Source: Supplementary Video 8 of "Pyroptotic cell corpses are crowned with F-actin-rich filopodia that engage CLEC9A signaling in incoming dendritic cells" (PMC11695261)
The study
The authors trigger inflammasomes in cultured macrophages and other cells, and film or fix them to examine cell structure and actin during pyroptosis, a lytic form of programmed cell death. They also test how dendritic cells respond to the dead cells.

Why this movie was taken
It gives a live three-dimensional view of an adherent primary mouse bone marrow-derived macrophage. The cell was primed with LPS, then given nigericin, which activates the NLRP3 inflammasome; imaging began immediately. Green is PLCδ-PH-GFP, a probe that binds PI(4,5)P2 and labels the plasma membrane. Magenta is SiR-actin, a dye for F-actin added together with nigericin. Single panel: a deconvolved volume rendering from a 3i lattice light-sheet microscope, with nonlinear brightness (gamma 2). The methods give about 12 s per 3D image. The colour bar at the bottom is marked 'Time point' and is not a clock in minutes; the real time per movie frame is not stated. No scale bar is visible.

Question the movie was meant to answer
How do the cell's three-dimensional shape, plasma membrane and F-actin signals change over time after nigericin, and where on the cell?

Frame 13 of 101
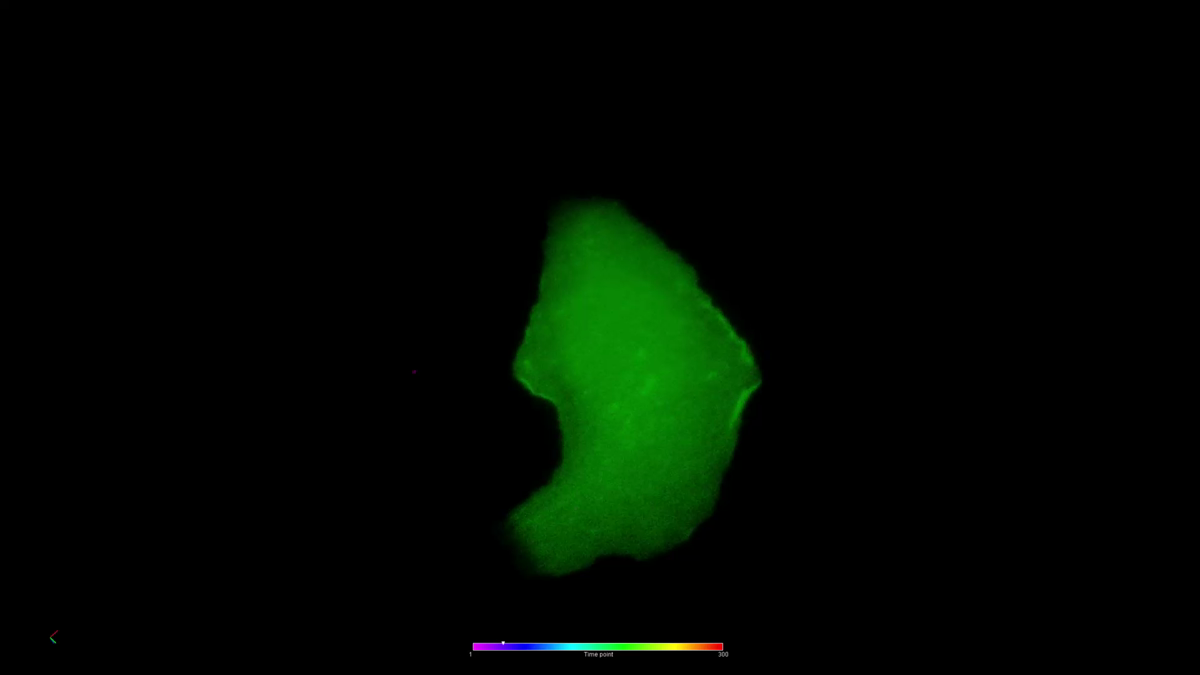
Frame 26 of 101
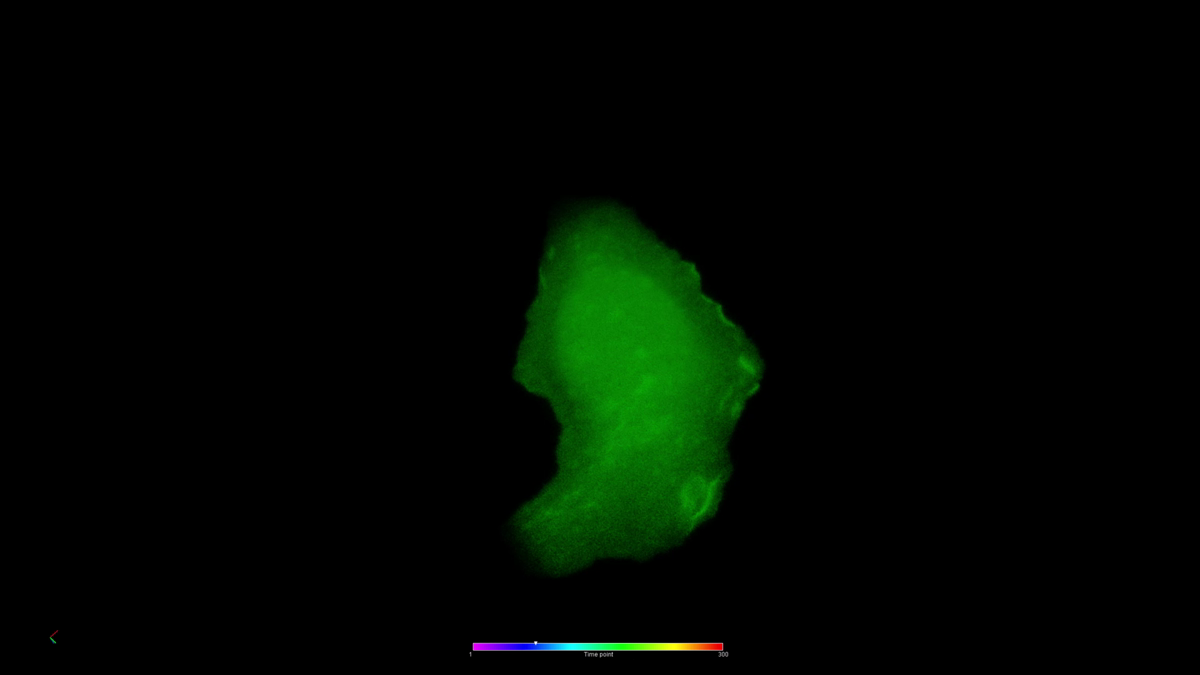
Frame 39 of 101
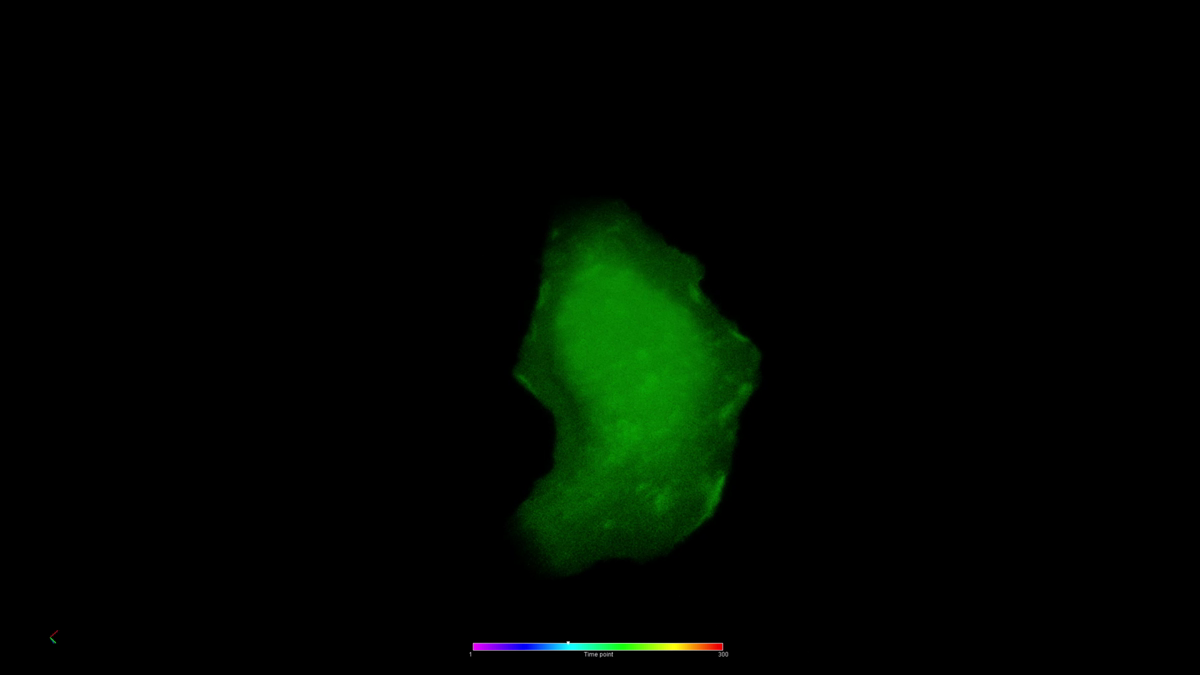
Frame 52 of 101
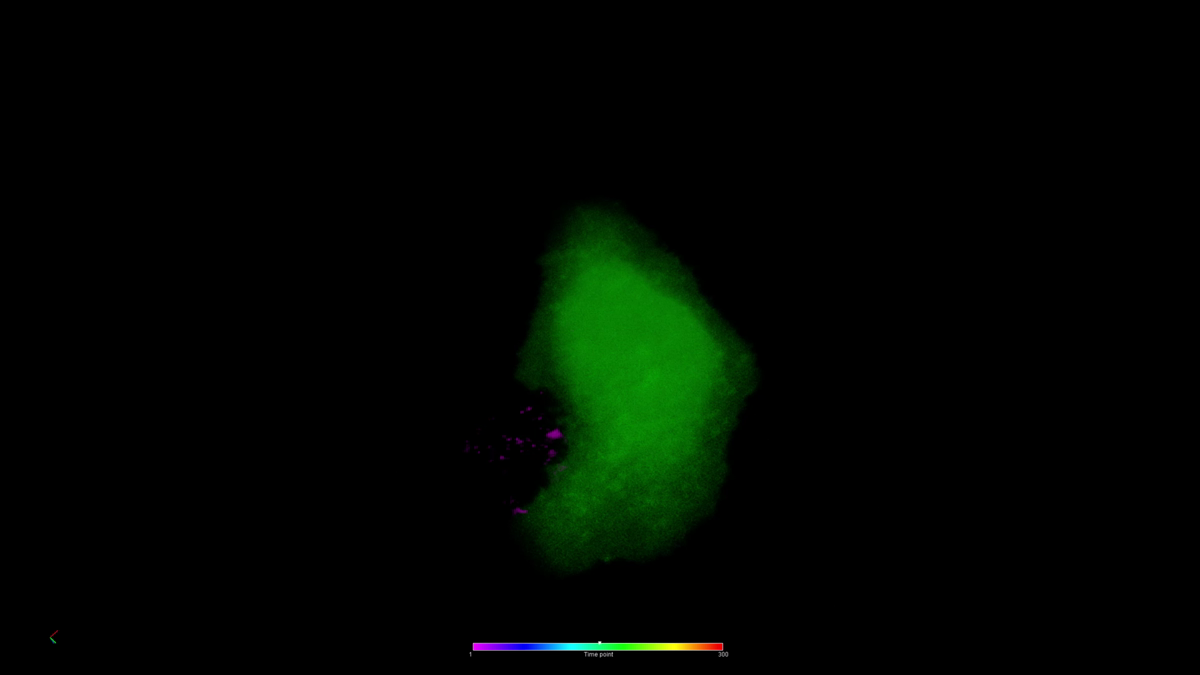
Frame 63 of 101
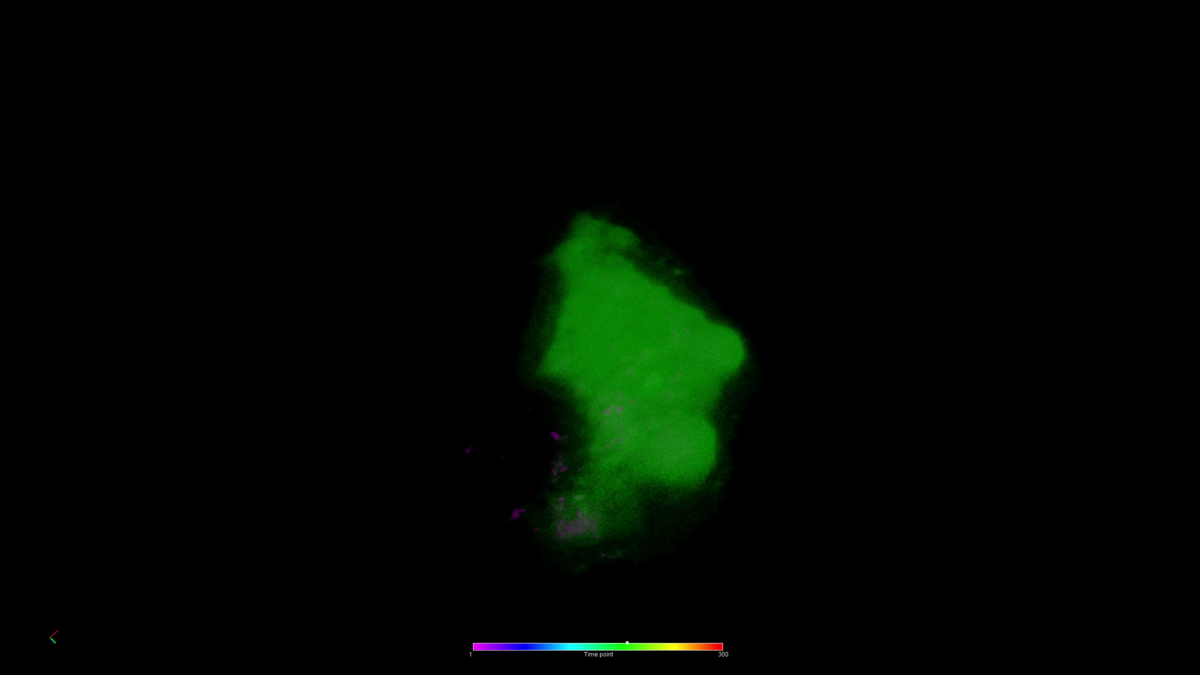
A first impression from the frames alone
All three lytic bulges form at or beside the former ruffling hot spots. Seen: PLCδ-PH-GFP folds, loops and a ring recur for most of frames 9-49 at the sharp corner and along the lower convex flank, and intermittently at the concave-side corner. After a quiet, spiky phase, the two large bulges (62-63) arise at or just inside the first two sites and a smaller bulge (65) beside the third. The long smooth concave bay, which ruffled little, gives none. Inference: past ruffling may leave spare folded membrane, a Rac-remodelled weak cortex or local PI(4,5)P2 enrichment, so the live cell's behaviour would set where osmotic pressure later pushes membrane out. Two of the sites are also geometric corners, so shape or adhesion pattern alone could explain the match in one cell. The notes describe the sites separately but do not link them.

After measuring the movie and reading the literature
Dying macrophage's blisters do not reliably follow ruffles
In one filmed dying macrophage the two largest blisters swell out on the side that had been rippling, but two further lobes swell where almost nothing rippled, the match is not clearly better than chance, and a second measured cell does not show it.

A macrophage given nigericin ripples its edge, falls still, then swells out smooth blisters as it ruptures. The first reader proposed that blisters arise where the edge had rippled. The decisive test, ripple maps against blister roots in many cells in true 3D, cannot be run on these renderings. The tests that can be run do not support the claim.

Seen: the rippling is real, from about frame 8 to 48, mostly on the lower convex flank and sharp corner, less at the concave corner and upper-left edge. It is near background by frames 53-57. Blisters break out at frames 62-63. The two largest lie on the active side and the quiet bay makes none. All three named blisters project to above-median ruffling.

Against the claim: 'all three' leaves out two lobes that grow at the apex in the same frames, at the least ruffled stretch of the margin. Counting them, 3 of 5 sites match. Rotating the sites around the outline does as well in 6-22% of cases for three sites, whichever band, statistic or blister point is used, and in 50-67% for five. The lower blister's centre is about 62 px inside the margin. An equally active upper-left edge gave no large blister. With so few sites the power is low, so a weak bias is not excluded.

The one other cell I could measure, Video 9, does not repeat it (p 0.17-0.86). In one cell of Video 2, by eye, blisters scatter around the thick body.

I first preferred another account, that blisters come from the rim of the thick cell body. Tested, it holds in this cell only at some grey levels (three-site p 0.013-0.22) and fails in Video 9 (p 0.50-0.86), so I do not claim it. Margin curvature does not explain the sites either. The tilted view, with z pointing up the page, adds uncertainty to every position.

Untested: cause. Nothing here reports spare membrane, cortex strength, pressure or pore position.

The paper reports ruffling, its arrest and one-sided blistering, and arrows these same two blisters. Extended Data Fig. 1 adds no blister map. The nearest siting study I opened concerns Dictyostelium blebs (PMC5532237); the nearest pyroptosis study, BMDM blebbing without myosin (PMC6294780). What remains is an open question resting on one cell, best read as chance plus shared coarse geometry.

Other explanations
1. Blisters arise at the rim of the thick cell body: about 15%. My first reading; tested and not upheld. In Video 8 the three main centres lie 0-22 px from the frame-61 outline at grey level 100 (p = 0.019, depth-matched 0.046), but p is 0.09-0.22 at levels 70, 85 and 130, and for five sites depth-matched p is 0.09-0.40 at all levels. In Video 9 it fails (p 0.50-0.86). Video 2 suggests it by eye only. 
2. Ruffle history sets the site (spare membrane, weak cortex, PI(4,5)P2): about 10%. Evidence as above; mechanism untested, since no signal here reports cortex strength or membrane reserve. 
3. Margin curvature or corners: about 5%. Curvature percentiles 0.58, 0.23, 0.14, p = 0.84 against convexity. 
4. Unseen local factors (GSDMD pores, NINJ1 clusters, adhesion): about 5% as a specific claim, untestable. 
Contributing artefact in every case: the panels use a shifted axis with z pointing up the page, so tall blisters are displaced from their roots by an unknown amount.

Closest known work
Nearest opened: PMC11695261 (source), same cell, reports ruffling, its arrest and one-sided blistering; differs in not relating the two places. 
PMC6294780 (opened by keyword): BMDM pyroptotic blebs accompany loss of integrity and do not need ROCK or myosin II; no site analysis in the passages read. 
PMC5532237 (opened by keyword): Dictyostelium bleb sites predicted from contour, favouring concave regions; nearest 'where do blebs form' test, in living motile cells. 
Abstract only, not opened: PMC4807848 (excess surface stored in bleb-like protrusions), PMC8293990 (osmotic pressure in astrocyte pyroptosis), PMC13213987 (invaginations at bleb bases). 
Left as new: only the untested question whether ruffle history biases pyroptotic blister sites.

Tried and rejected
Thick-body-rim account, my first preference: threshold-dependent in Video 8 and absent in Video 9, so demoted. Curvature: rejected. Edge brightness at frame 60: p = 0.11 (three), 0.04 (five), one of several covariates, uncorrected. Outline movement in Video 9: 0.68, p = 0.17. Fixed diagonal streaks in the mean top-hat prompted use of temporal deviation too; it weakens the match (p about 0.18). Automated blobs in Video 2 included nucleus and debris, so no count is claimed. First crops missed the cell. Blister centres were placed by hand, unblinded.

